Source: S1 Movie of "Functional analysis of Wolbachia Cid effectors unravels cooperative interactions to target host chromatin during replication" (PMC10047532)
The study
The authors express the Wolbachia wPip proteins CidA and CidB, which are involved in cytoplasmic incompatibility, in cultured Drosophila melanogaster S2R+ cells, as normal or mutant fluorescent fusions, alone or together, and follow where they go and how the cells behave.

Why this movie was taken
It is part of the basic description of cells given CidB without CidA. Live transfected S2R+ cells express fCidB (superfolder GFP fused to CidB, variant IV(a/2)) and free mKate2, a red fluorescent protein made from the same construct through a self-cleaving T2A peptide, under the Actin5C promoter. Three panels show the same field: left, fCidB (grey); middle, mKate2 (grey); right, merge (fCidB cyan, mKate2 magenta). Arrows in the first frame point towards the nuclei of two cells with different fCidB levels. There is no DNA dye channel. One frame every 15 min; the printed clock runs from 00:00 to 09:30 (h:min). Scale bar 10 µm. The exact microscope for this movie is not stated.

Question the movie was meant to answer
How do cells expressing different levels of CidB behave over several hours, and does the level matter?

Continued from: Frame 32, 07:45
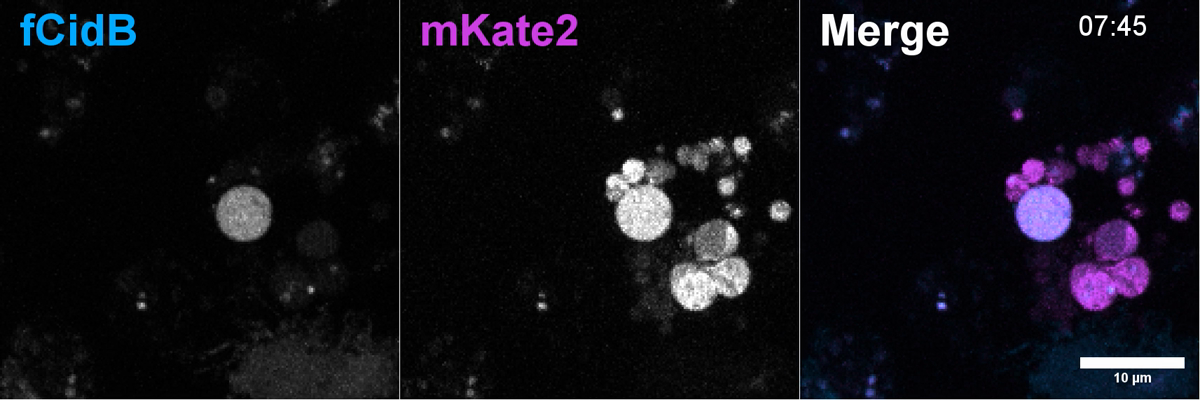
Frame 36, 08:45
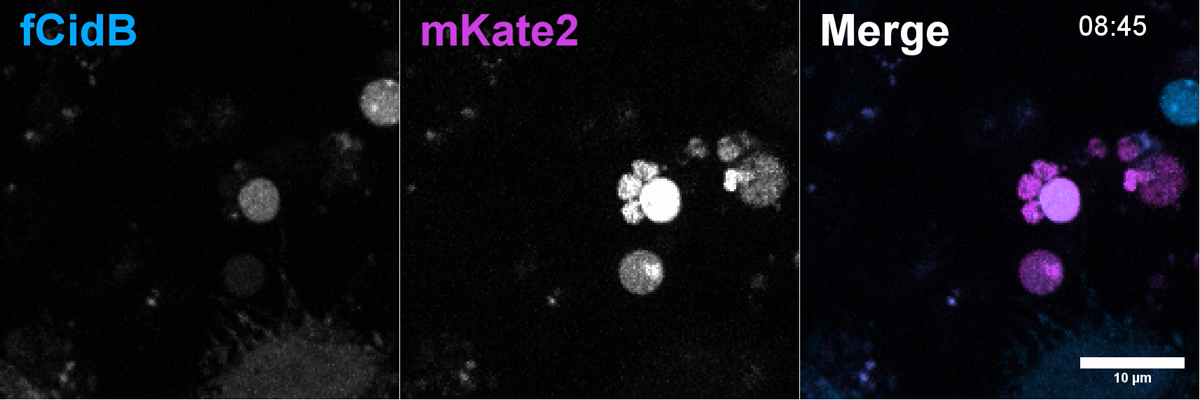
The low expresser shows no recovery. At 08:00 and 08:15 only scattered, dim mKate2 bodies, mostly under about 2 µm, lie near its former position and over the neighbour; few remain by 08:45, and no nucleus reappears. They are about as dim as its cytoplasm was, so they are probably its apoptotic bodies, and death is more likely than loss of focus. The neighbour, with a diffuse fCidB-channel signal but hardly any mKate2, stays spread and extends fine processes under the same illumination, which weakly argues against general phototoxicity.

The high expresser's sphere changes in two steps. At 08:00 its fCidB falls by more than a third while its diameter holds near 5 µm, its mKate2 loses only about a tenth and the neighbour's signal holds, so general bleaching does not explain it. CidB may be degraded, or its fluorophore quenched: GFP-type proteins dim in acid, whereas mKate2 resists it (PMC4207750). The sphere then shrinks to about 4 µm by 08:45, halving its volume, and mKate2 brightens strongly, as if water leaves behind a sealed membrane; fCidB recovers only slightly.

The two bright 4 µm bodies are gone by 08:00, as expected of drifting fragments. The dimmer body keeps its mKate2-rich crescent as it turns, so the crescent is probably a cytoplasmic part of it. At 08:45 an fCidB-rich, mKate2-poor body is at the field edge, perhaps a nuclear remnant that has lost mKate2, or one that drifted between channel exposures.

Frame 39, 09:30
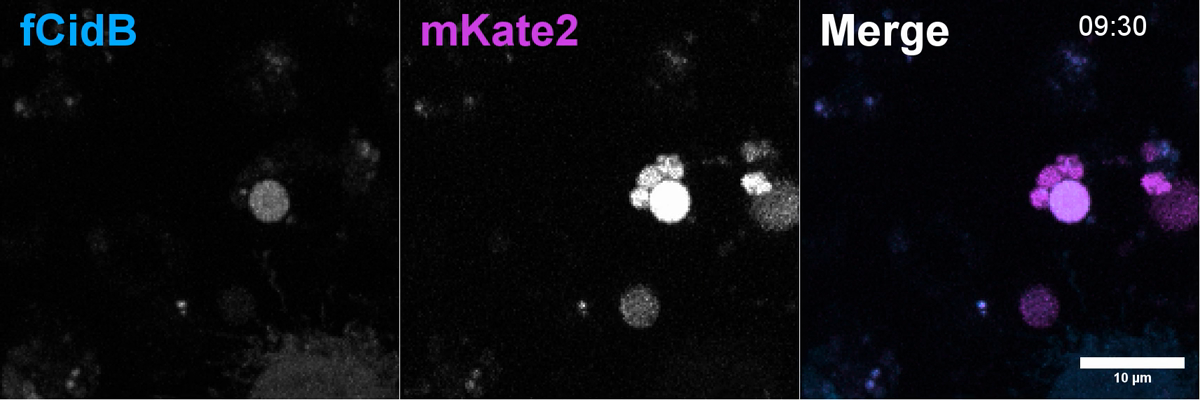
The high expresser is now only debris, and its cell death has reached a slow late stage. Its fCidB-rich sphere stays near 4 µm, so the earlier shrinkage has stopped, and it retains both proteins at steady levels behind a probably sealed membrane. The mKate2-rich bodies clustered beside it contain little fCidB, so they are probably mostly cytoplasmic fragments. The drifting dimmer body keeps its crescent until 09:15, then loses it and dims overall by 09:30; simple mixing of mKate2 inside it would not dim the whole body, so it has more probably left focus or leaked. Larger, dim mKate2 bodies of about 5–6 µm may be swollen fragments.

The low expresser does not reappear, while the mKate2-poor neighbour keeps remodelling its fine processes, without visible engulfment.

Overall, neither marked cell visibly divided. The high expresser's nucleus buckled from about 04:30 and it blebbed from 05:15; the low expresser's nucleus became notched from about 06:15, with probable small blebs from about 07:00. The order fits dose-dependent timing of CidB toxicity from interphase. Two cells cannot establish that relationship.

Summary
Without CidA, CidB concentrates in the interphase nucleus of these S2R+ cells, while mKate2 from the same transcript fills the whole cell. CidB probably undergoes selective nuclear import or retention; it is known to bind the import receptor karyopherin-α (PMC6881146). For the first four hours both marked cells load more CidB, remodel their edges and do not divide: nuclear fCidB rises at least threefold in each. The low expresser also carries a CidB rod or focus.

The high expresser's nucleus notches reversibly at 03:45, then shrinks by about a third and buckles at 04:30–04:45 as its fCidB is concentrated. Processes withdraw at 05:15, blebs cover the margin by 05:30, and the nucleus is lobed and fragmenting by 05:45. By 06:30 the cell is dispersing into mKate2-filled bodies, an apoptosis-like death. CidB stays with the nuclear pieces, and many fragments probably remain sealed.

The low expresser follows about two hours behind. Its nucleus shrinks by a quarter and notches by 06:15, is cleft at 06:30, lobes severely at 06:45 and is reduced to foci by 07:30. Its dim margin forms small rounded lobes, probably blebs, from about 07:00. At 07:45 the body is breaking into small pieces that keep their mKate2, and it does not recover by 09:30.

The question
The movie answers partly. Both CidB-expressing cells stay in apparent interphase, accumulate CidB and then break down, without visible division. The higher expresser fails first, so dose appears to affect when cells fail more than whether they fail. A simple concentration threshold does not fit: the low expresser's nucleus fails at a nuclear fCidB level that the high expresser reached near 02:00 and tolerated for over two hours. Its summed exposure is also smaller. Time since expression began, cell state or signals from the dying neighbour may matter too.

The high expresser's death is clear. The low expresser's is likely: its pieces keep the mKate2 level of the intact cell, arguing against a leak, although overlying debris and focus hide part of it. A third cell, with a diffuse, non-nuclear fCidB-channel signal that nearly doubles and hardly any mKate2, survives throughout; this weakly argues against phototoxicity, but what it makes is unclear. In the study's other time-lapse, a cell making CidA with CidB stays alive under 15-min imaging and divides, which fits protection by CidA. One cell per dose, without an mKate2-only control here, cannot establish dose dependence or exclude expression load.

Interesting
1. The low expresser's CidB rod, about 1.5 µm long, alternates with a compact focus for hours, without a matching mKate2 structure. In the study's Hoechst-stained cells, similar CidB bars lie on or beside the heterochromatin around the nucleolus, so this is its probable site. I am confident that a persistent assembly exists, and moderately sure of the site. DNA and nucleolar markers in live cells, three-dimensional imaging and photobleaching would test this.

2. Nuclear shrinkage and distortion precede clear blebbing in both cells, by roughly half an hour to an hour. CidB may damage chromatin or the nuclear envelope before execution of cell death, or early caspase activity and actomyosin force may deform the nucleus first, as in other apoptotic cells (PMC8508646). I am moderately sure of the order, but not of the cause. Lamin, DNA-damage and caspase reporters, caspase inhibition and a catalytically inactive CidB would help.

3. In the high expresser's sphere, fCidB falls by more than a third at 08:00 without a size change, while mKate2 is nearly steady; the sphere then halves in volume and mKate2 brightens strongly. CidB may be degraded, or its GFP quenched by acid, behind a sealed membrane. General bleaching is unlikely because the neighbour's signal holds. The divergence is clear; its cause is not. Proteasome inhibition, a pH sensor and a membrane-impermeant dye would separate these.

